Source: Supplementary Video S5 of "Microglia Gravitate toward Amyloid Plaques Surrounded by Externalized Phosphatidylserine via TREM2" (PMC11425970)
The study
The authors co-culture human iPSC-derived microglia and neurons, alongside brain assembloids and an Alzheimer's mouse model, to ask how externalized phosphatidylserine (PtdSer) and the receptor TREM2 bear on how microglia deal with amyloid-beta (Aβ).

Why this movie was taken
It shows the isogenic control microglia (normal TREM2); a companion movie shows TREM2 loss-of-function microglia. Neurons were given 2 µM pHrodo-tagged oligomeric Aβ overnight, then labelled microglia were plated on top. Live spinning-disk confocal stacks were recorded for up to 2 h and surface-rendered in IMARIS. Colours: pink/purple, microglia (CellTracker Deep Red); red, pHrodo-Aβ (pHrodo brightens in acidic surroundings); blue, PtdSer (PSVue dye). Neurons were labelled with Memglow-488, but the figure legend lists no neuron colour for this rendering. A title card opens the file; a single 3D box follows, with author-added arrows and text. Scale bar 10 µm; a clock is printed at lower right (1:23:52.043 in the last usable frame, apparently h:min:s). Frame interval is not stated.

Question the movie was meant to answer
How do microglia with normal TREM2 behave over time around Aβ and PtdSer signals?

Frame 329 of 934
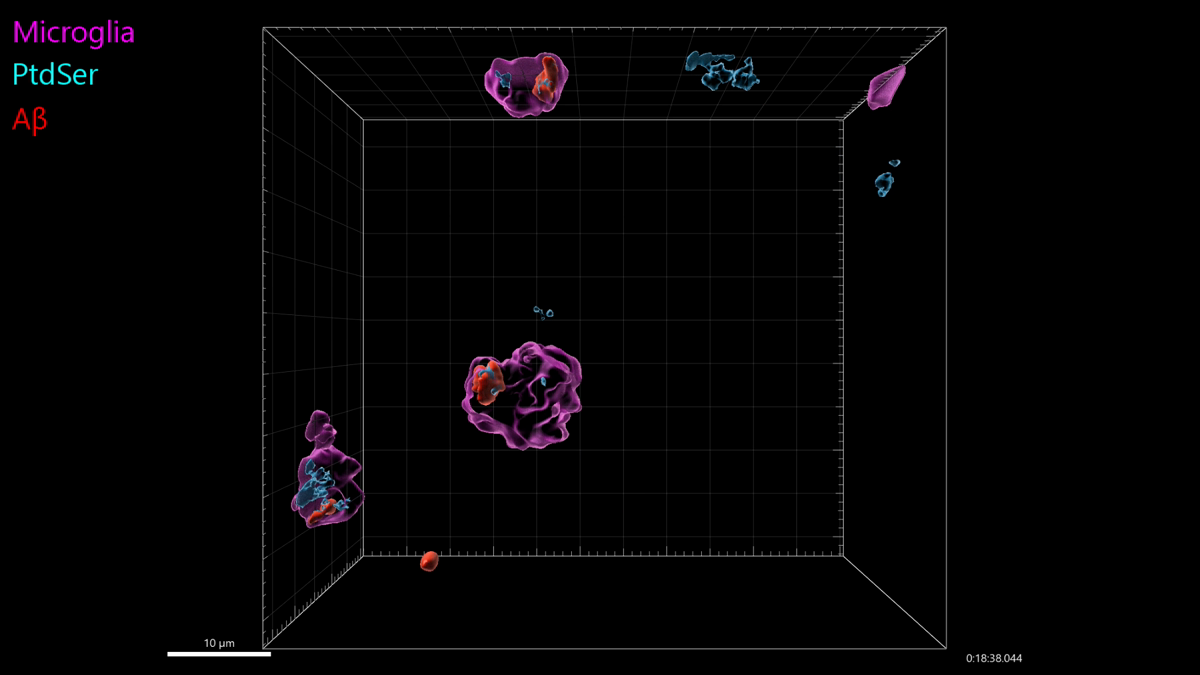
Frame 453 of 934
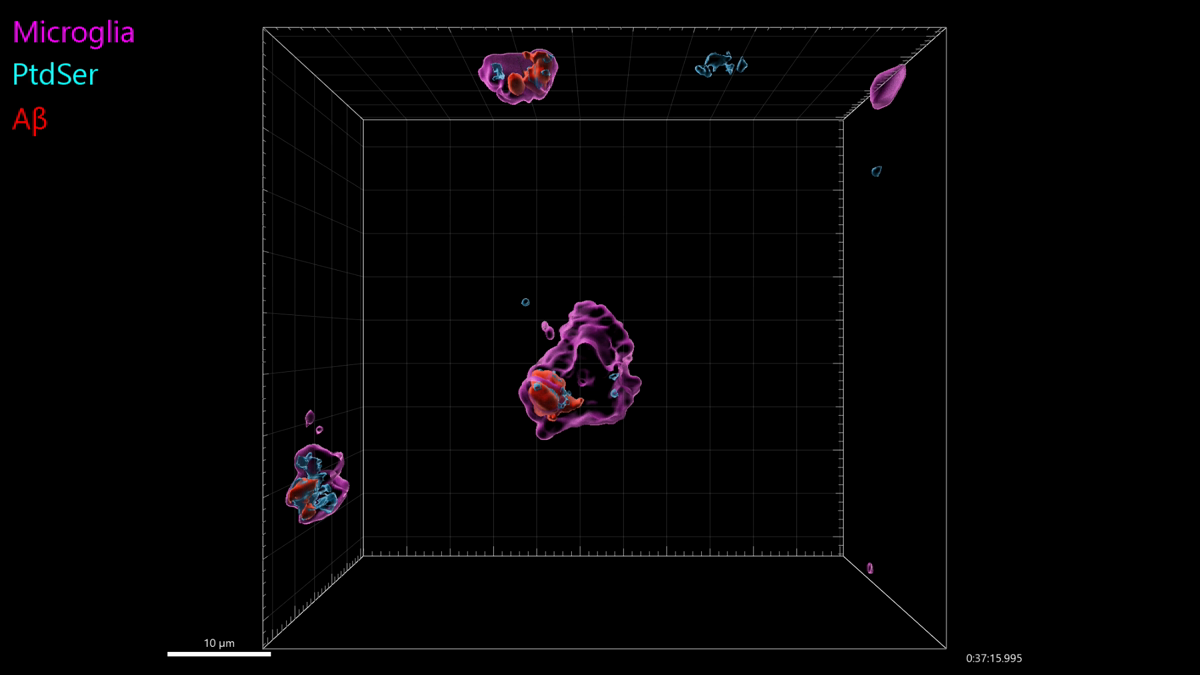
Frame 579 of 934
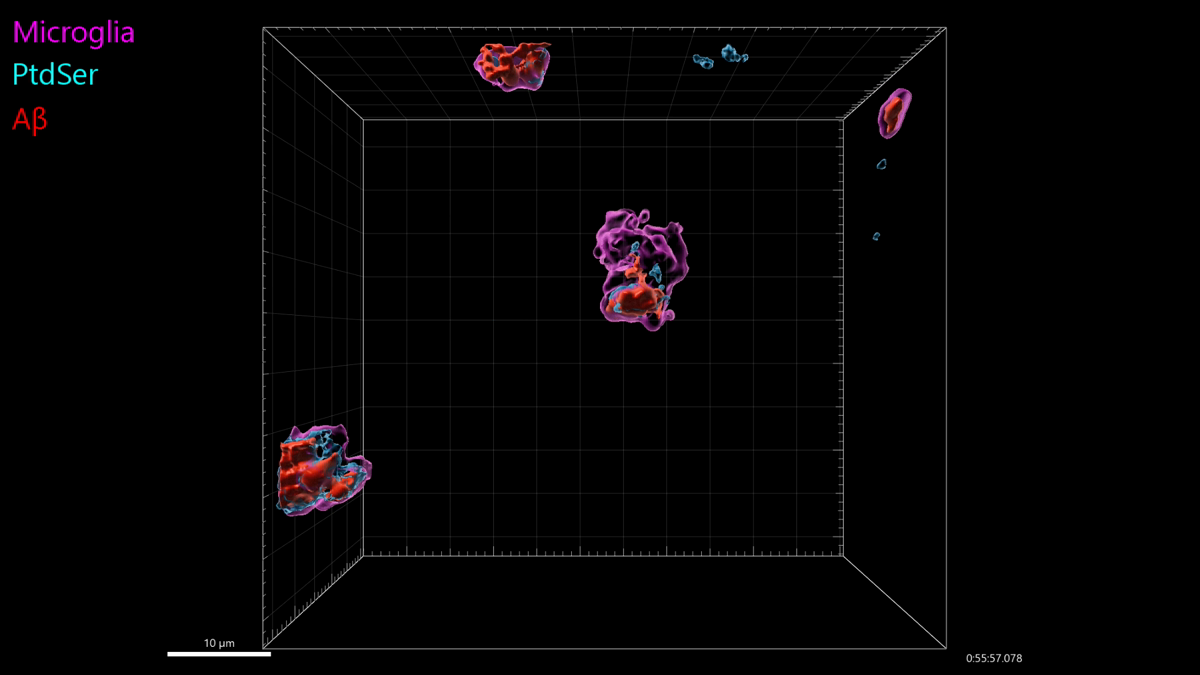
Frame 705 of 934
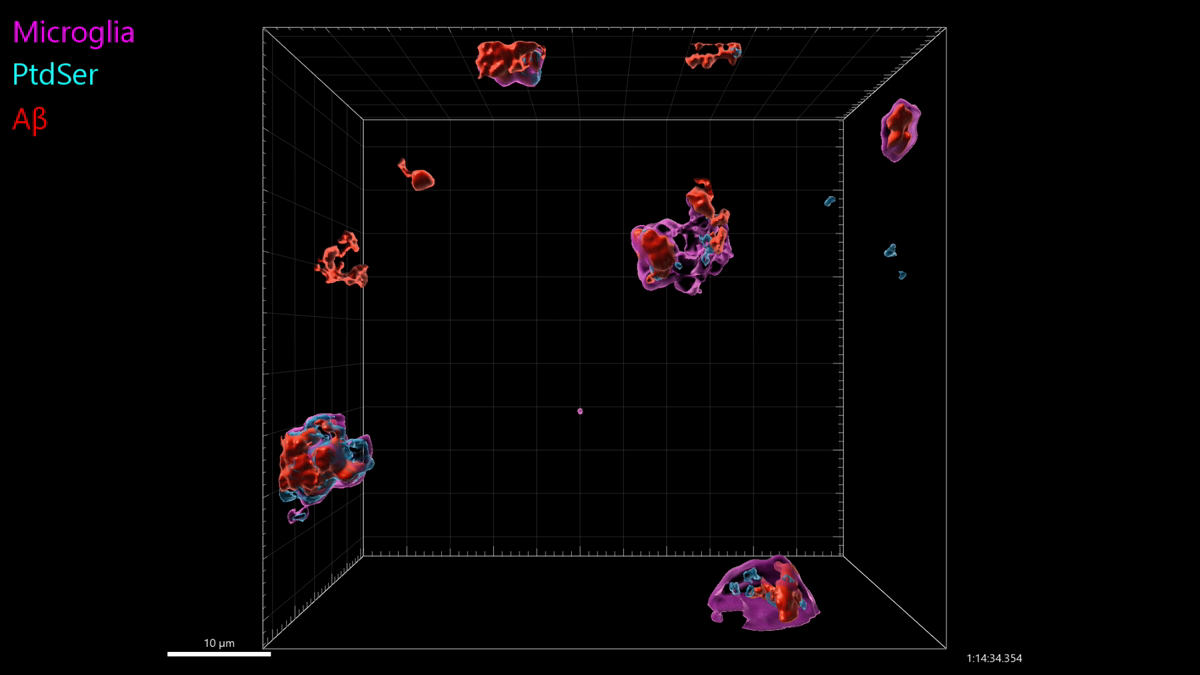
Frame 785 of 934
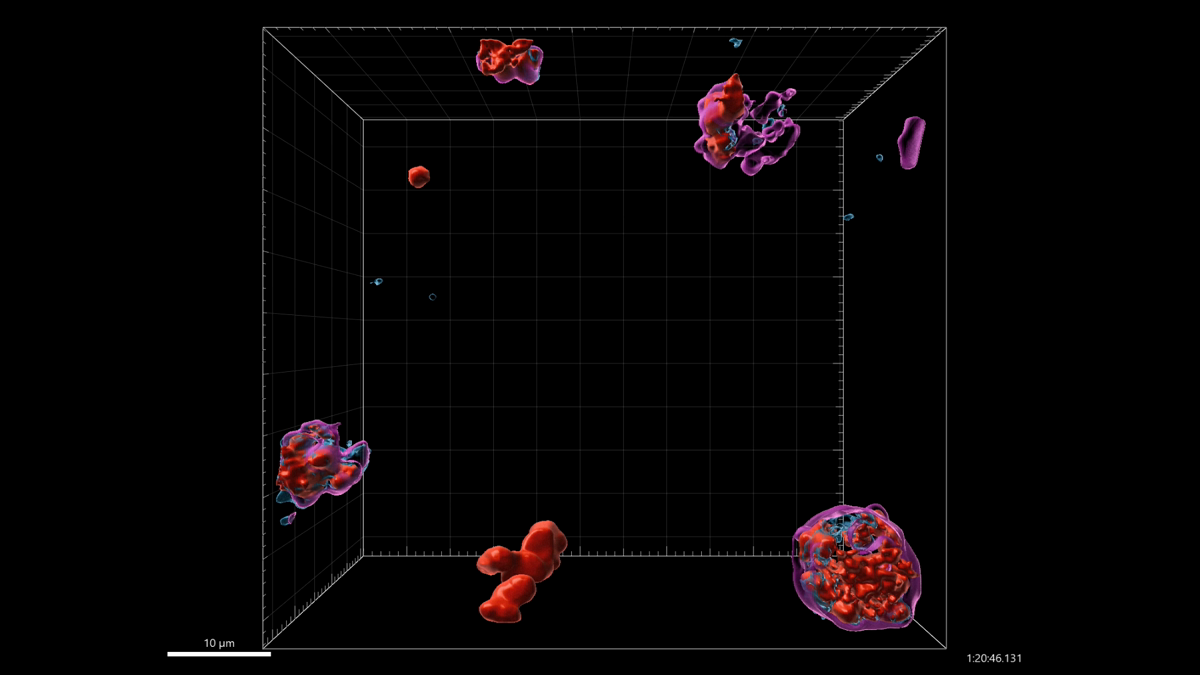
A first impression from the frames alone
Sites that first show PtdSer later show pHrodo-Aβ in nearly the same place. Seen: the central PtdSer patch shrinks from 3 to 19 min, and a PtdSer fleck lies at or near its place at about 37-43 min and again at 59-62 min. A branched Aβ body appears about 1-2 µm from the last fleck at 68-71 min and again at 84 min. The upper site is PtdSer-only for about an hour, then carries Aβ from 68 min. Two of the four large initial PtdSer sites therefore gain Aβ, while the left and right sites do not clearly do so. The notes treat the central patch as lost and the late Aβ as separate. Inference: long-lived membrane sites, perhaps stressed neurites or cell bodies, may expose PtdSer first and later accumulate or acidify Aβ. This would reverse the simple order in which Aβ damage comes first and PtdSer second. Chance overlap, projection in depth and focus changes remain possible.

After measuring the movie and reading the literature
Amyloid signal appears late at one phosphatidylserine site
In one movie, one of four patches that at first showed only an exposed-membrane signal clearly gained an amyloid signal about an hour later, and two others did so weakly, but the amyloid had been added the day before and four of seven late amyloid bodies appeared elsewhere, so the order of events cannot be read.

The tests that would settle this cannot be run on the rendered file: true 3D distance, raw sub-threshold amyloid signal, the neuron channel, a pH-insensitive tag, and a microglia-free control.

What is seen: of four free phosphatidylserine patches in one movie, one clearly gains amyloid later. The patch right of the upper microglion is blue only for twenty time points and shrinks. A red body appears at 65 min, 92% inside the old blue footprint, and stays for five time points. The central patch is weak: its last flecks are about 35 pixels, and the red body lies 1-2 µm away, overlaps 4-22%, and is present at three of the last seven time points. The left patch is only grazed. The right one gains nothing.

Three of six late amyloid bodies touch former phosphatidylserine, against 0.7 expected by chance (P = 0.026 by count, 0.014 by overlap), but P rises to 0.05 with a small position tolerance. A seventh, large late body was not in the test and lies elsewhere, so the fuller count is three of seven. The result rests mainly on the upper site, in projection, chosen after the fact.

The claimed order is not supported. Neurons received amyloid overnight before imaging. Amyloid surfaces are present at the first time point, one about 6 µm from the central patch. The tag brightens with acidity, so its appearance does not date arrival. Six bodies start between 65 and 71 min, three of them away from phosphatidylserine. This suggests a shared change in visibility, but two measurements count against a simple one: amyloid inside microglia does not step up then, and the bodies disappear at different times.

Companion movies give no repeat (0 of 2). In S6 the one marked site has both signals from the first view. In S8 red is drawn first and blue appears inside it, although the authors label it double-positive from the start, so blue may have been hidden. S4 shows phosphatidylserine first, but inside a microglion, and Figure 2f reports that. Figure 5d's 80 min panel falls when the upper and central late bodies are off.

My best reading, about 50%, is amyloid already on neuronal debris becoming visible late, partly on debris that had carried phosphatidylserine. That cause is inferred, not tested. A phosphatidylserine-first site remains possible at about 12-13%. The nearest opened paper is the source itself; what is left as new is one clear free-site case.

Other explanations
1. PtdSer first, Aβ accumulating or acidifying later at long-lived sites, about 13%. For: 92% overlap at 1 of 4 sites; chance tests; microglial red does not step up at onset. Against: Aβ dosed overnight; 4 of 7 late bodies elsewhere; right site gains none; 0 of 2 companion movies.
2. Projection coincidence, about 20% overall, and more likely for the central and left sites than the upper. For: one camera view; single-body P 0.10-0.13; P = 0.05 with tolerance. Against: joint P 0.014-0.026; interleaved surfaces at the upper site. Perspective limits the depth there but does not prove contact (inference).
3. Sub-threshold microglial process, or material left by the passing microglion, about 10%. For: it crossed the central site at t6-10. Against: about 30 min gap; no microglial surface there when Aβ appears.
4. PSVue bleed-through into red: unlikely, since red rises as blue falls.
The remaining 7% or so is unassigned.

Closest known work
PMC11425970 (source; the only paper opened). Same: dyes, co-culture, static PtdSer/Aβ overlap on neurons, and PtdSer-then-pHrodo order. Different: that order is inside microglia. Left as new: one clear and two weak free sites where red appears after blue.
Search abstracts only, not opened: PMC10548173, Aβ oligomers make spines externalise PtdSer, engulfed through TREM2, so Aβ first; PMC10952257, exposed PtdSer as a TREM2 ligand; PMC4229098, Aβ oligomers bind neuronal synapses. Huang et al. (ePtdSer around plaques) is known here only through the source text. Absence of a closer paper is limited to title and abstract searches.

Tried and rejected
"2 of 4 sites" replaced by 1 clear plus 2 weak. Late Aβ confined to PtdSer sites: rejected, 4 of 7 are elsewhere. Simple field-wide red gain change: not supported, microglial red does not step up at t20-22. My earlier wording that the bodies vanish together was too strong: they go off at different times. Bleed-through: unlikely. Earlier free Aβ as the seed: the mid-upper body overlaps it by 52%, the central body is 6 px away, the others 67-220 px. Clock crops in checks were blank, so times come from the sheets. A check printed no numbers and was rerun as a check.

